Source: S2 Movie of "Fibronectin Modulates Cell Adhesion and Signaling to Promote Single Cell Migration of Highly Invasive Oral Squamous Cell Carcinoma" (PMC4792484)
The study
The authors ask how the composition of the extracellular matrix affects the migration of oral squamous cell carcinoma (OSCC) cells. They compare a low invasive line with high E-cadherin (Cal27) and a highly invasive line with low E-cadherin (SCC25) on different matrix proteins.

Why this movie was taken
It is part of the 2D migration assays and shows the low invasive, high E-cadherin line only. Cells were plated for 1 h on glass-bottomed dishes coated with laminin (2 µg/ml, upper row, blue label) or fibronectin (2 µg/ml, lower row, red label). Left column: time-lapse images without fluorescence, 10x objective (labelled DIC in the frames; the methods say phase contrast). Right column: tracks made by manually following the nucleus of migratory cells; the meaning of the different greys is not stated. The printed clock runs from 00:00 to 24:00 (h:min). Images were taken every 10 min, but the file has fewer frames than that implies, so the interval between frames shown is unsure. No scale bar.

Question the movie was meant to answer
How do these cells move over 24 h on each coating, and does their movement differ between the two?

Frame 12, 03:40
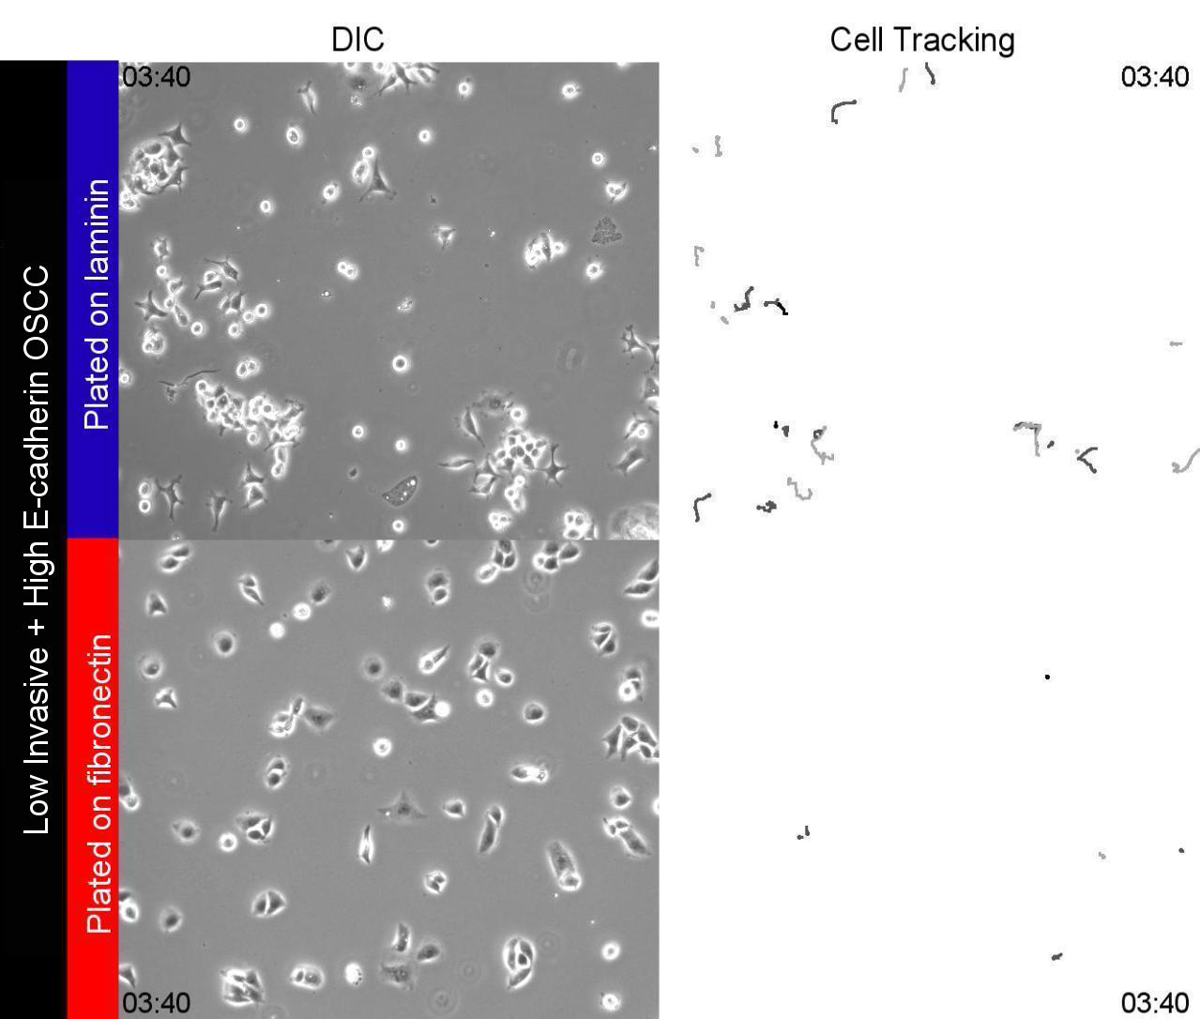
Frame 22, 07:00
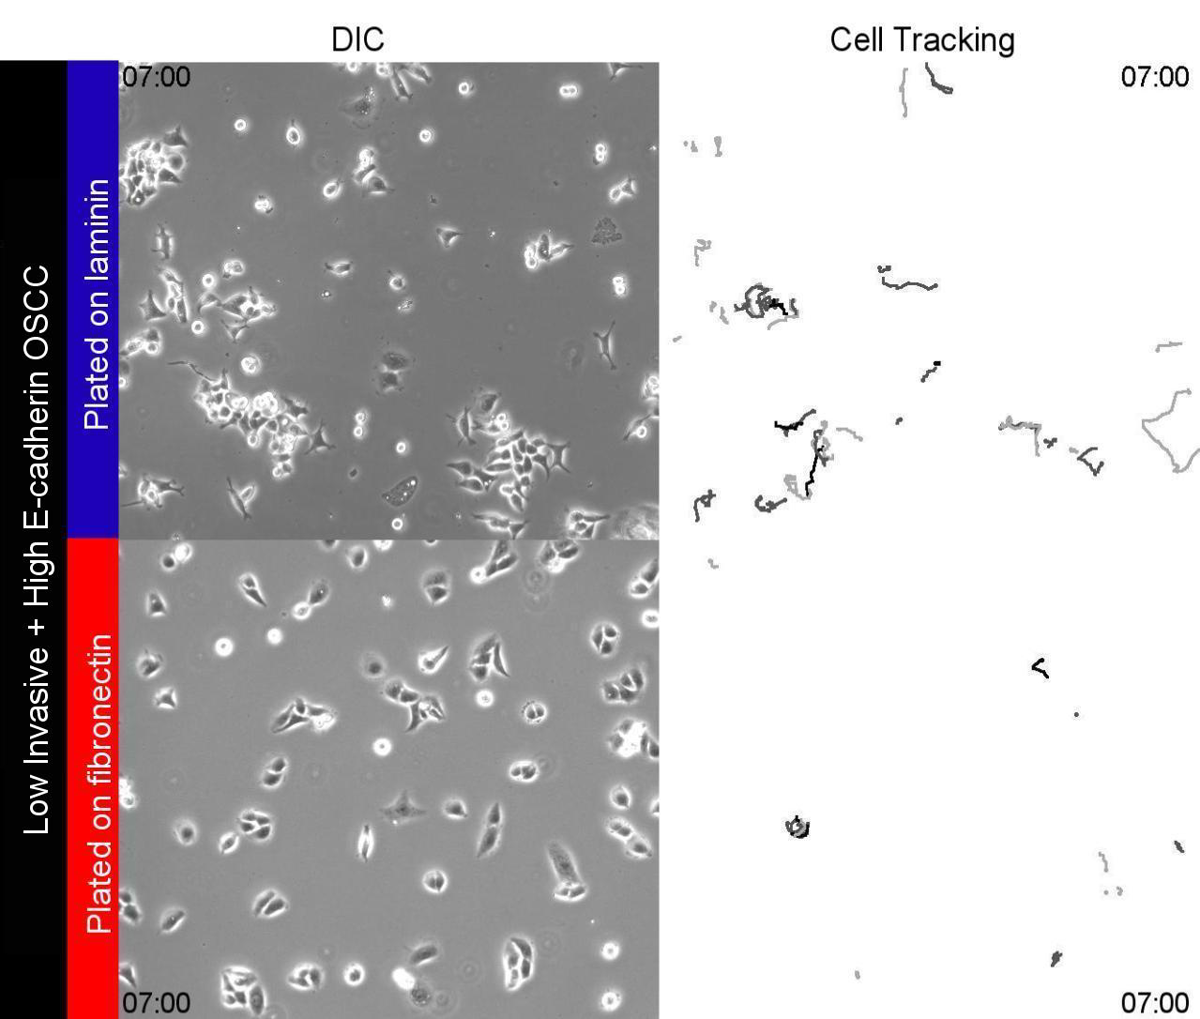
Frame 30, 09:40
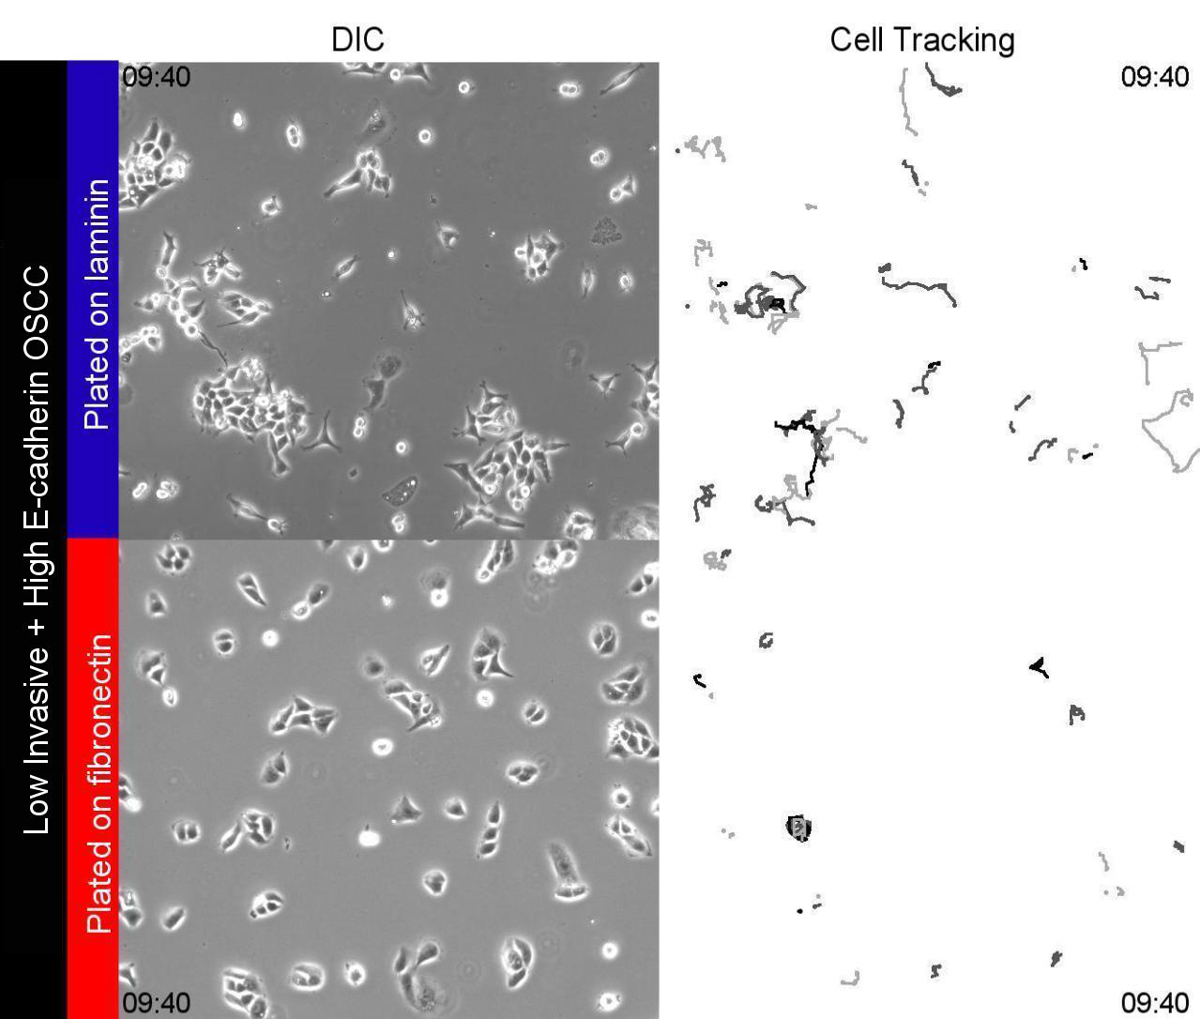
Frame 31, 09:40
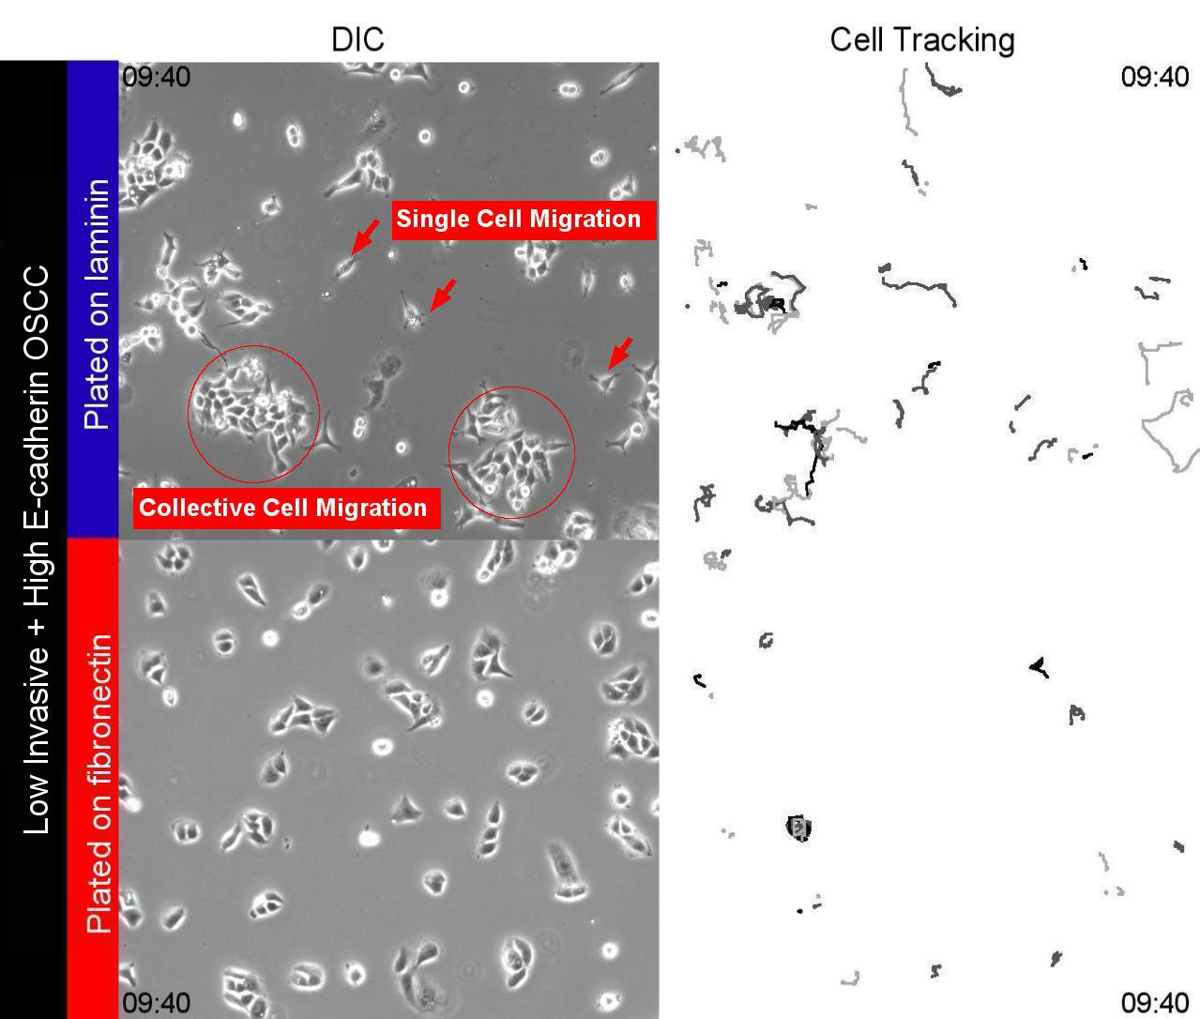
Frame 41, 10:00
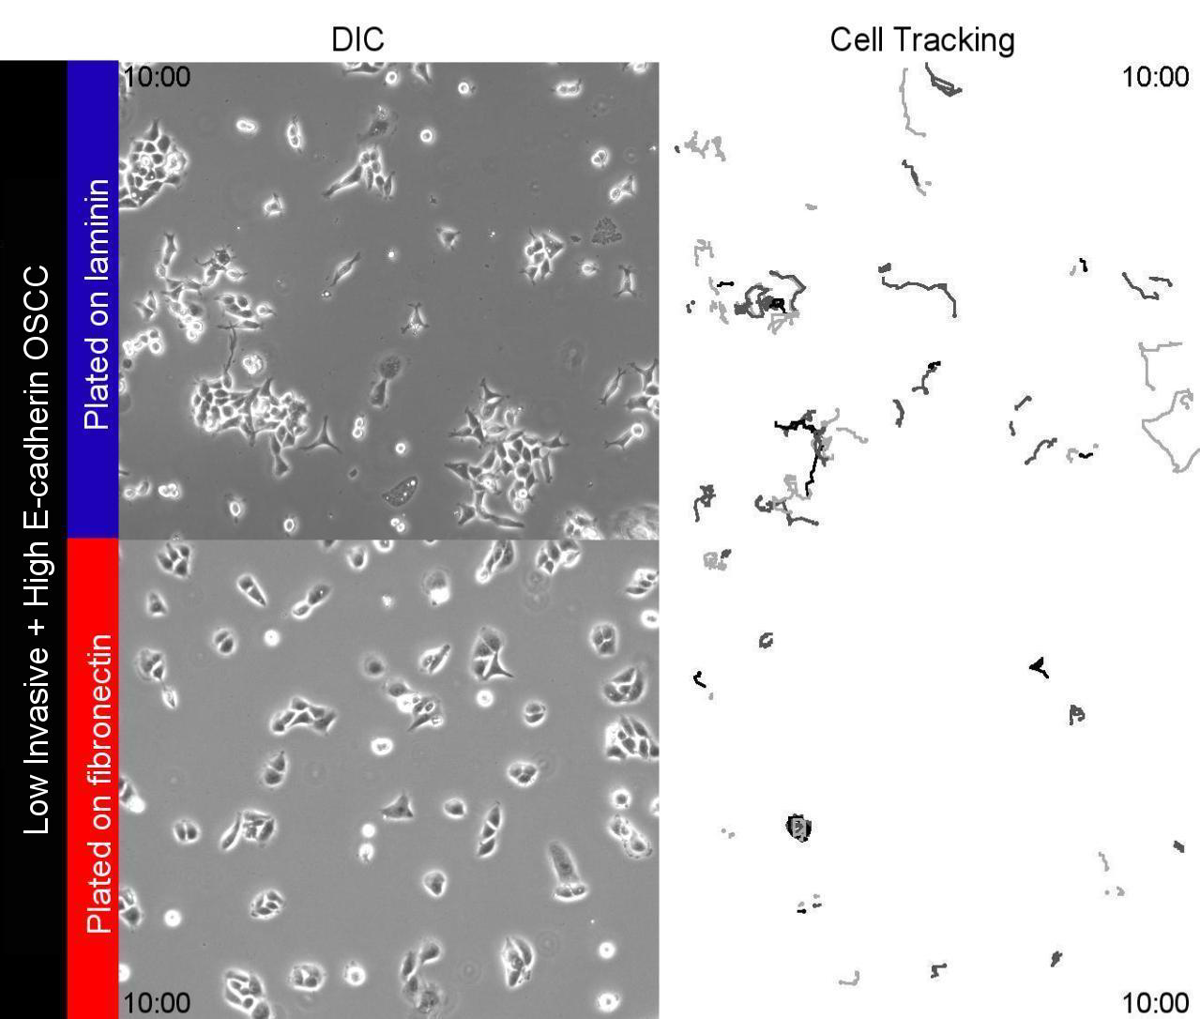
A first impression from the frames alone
Division scatters sisters on laminin but keeps them joined on fibronectin. On laminin, several divisions end with armed daughters that part: the open-matrix pair from 03:40, the doublet at 10:00, and the division at the edge of the top group at 17:40. On fibronectin nearly every division that can be followed leaves touching daughters. Inference: the coating may decide whether the post-mitotic contact matures into a junction, so division would act as a dispersal step on laminin and a colony-building step on fibronectin. The coating effect on migration could then be partly set in the first hour after cytokinesis. One exception is the flat laminin cell, whose daughters stay together.

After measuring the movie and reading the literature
Sister cancer cells part more often on laminin
In one filmed field per coating, 7 of 13 isolated dividing mouth-cancer cells on laminin had daughters that lost touch at least once, against 1 of about 21 on fibronectin; why is untested, and the laminin dishes carried a second coating substance.

The first reader saw daughters of isolated cells scatter on laminin and stay joined on fibronectin. The contrast is there, but weaker than stated, and its cause is untested.

What is missing comes first. There is one field per coating, unblinded scoring, no junction marker, and no laminin dish without poly-L-lysine, which the Methods list for laminin but not fibronectin. Movement after division was not matched. Movement before division could be tested, and it went against my own first explanation: mothers whose daughters parted were not clearly more motile than those whose daughters stayed (p=0.29), and laminin and fibronectin mothers moved alike (p=0.64).

What is seen: on laminin, 7 of 13 followed divisions gave sisters that lost contact at least once. The cleanest is the open-matrix cell, whose armed daughters are apart 100 minutes after dividing; another parts at about 160 minutes and a border cell at about two hours. The other four are less decisive: two re-touch, one splits after four hours beside a neighbouring pair, and one mixes with neighbours. Six laminin pairs stay joined, some beyond eleven hours, where the first reader named one. The 17:40 example fails. On fibronectin about 20 of 21 stay joined, often building colonies; in one, a daughter joins neighbours and leaves her sister. The test gives p=0.002, but 0.125 if only clean, permanent laminin partings count.

The proposed first-hour junction decision is not supported: six of seven laminin partings begin at 100 minutes or later, and some reverse. The paper's Fig 4 marks E-cadherin at contacts on both coatings, though single examples cannot exclude a weaker laminin junction. My best remaining reading, at about 45%, is that arms, crawling and capture by neighbours after division separate sisters more often in the laminin field. Two pairs that parted while round speak against it.

The paper shows wide laminin and tight fibronectin tracks, describes single plus collective movement on laminin and collective circling on fibronectin, and reports RhoA and Rac1 differences. It stopped tracking before cytokinesis, and I found no sister scoring in the text read or Figs 1, 2, 4, 6 and S1. In the low E-cadherin line, one sampled division per coating lost contact on both.

Dispersal after division is known in embryonic skin, and carcinoma cells leaving groups around mitosis have been filmed. What is left as new is a count in two fields, worth repeating with replicates and without poly-L-lysine.

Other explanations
(a) First reader's junction decision in the first hour, about 15%. For: 7/13 v 1/21. Against: 6 of 7 laminin first partings came 100 min or later, two pairs re-touched, 6 of 13 pairs stayed joined, and Fig 4A marks E-cadherin at contacts on both coatings (more arrows and a sharper actin outline on fibronectin, one example each, so a weaker laminin junction is not excluded). Untested: no junction marker in the movie.
(b) Poly-L-lysine: laminin dishes had poly-L-lysine (1 mg/ml) plus laminin; fibronectin dishes are listed with fibronectin only. About 35% that it contributes (overlaps with others).
(c) Field or seeding difference: laminin starts clumped with empty areas, fibronectin evenly dispersed. One field each; about 20% as main cause.
(d) Signalling: Fig 2 reports lower RhoA and higher Rac1 on fibronectin in this line; higher RhoA contractility on laminin could pull sisters apart. Untested at division.
(e) Thin contacts missed in phase contrast: may affect brief partings, not the lasting gaps.

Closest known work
PMC10553821 (opened at two passages) is nearest for the division step: newly divided embryonic skin mesenchymal cells separate at cytokinesis and migrate fast for about 3 h. Differs: tissue, cell type, no coating comparison in passages read.
PMC4792484 (source, opened in parts) is nearest for the coating contrast: single plus collective v collective; not scored by sisters.
PMC5573213 (opened at passages): head-and-neck carcinoma cells leave and rejoin groups around mitosis, daughters often linked by a thin cable; no coating comparison found.
Listings only, not opened: PMC10104879 (mitotic integrins), PMC10881148 (macrophages on laminin v fibronectin).
Left as new: only the per-division count by coating, 7/13 v 1/21 in one field each. No paper scoring this was found in ten searches.

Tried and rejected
Pre-division motility as explanation: tested, not supported (first run stopped on a coding error). Whole-panel segmentation failed on laminin and stayed poor, so its step sizes are not relied on. Local object counting shows the (594,285) parting but is confounded by debris for the open-matrix pair and has occasional extra or missed objects. The 17:40 example was rejected. Drift and held frames rejected as causes.

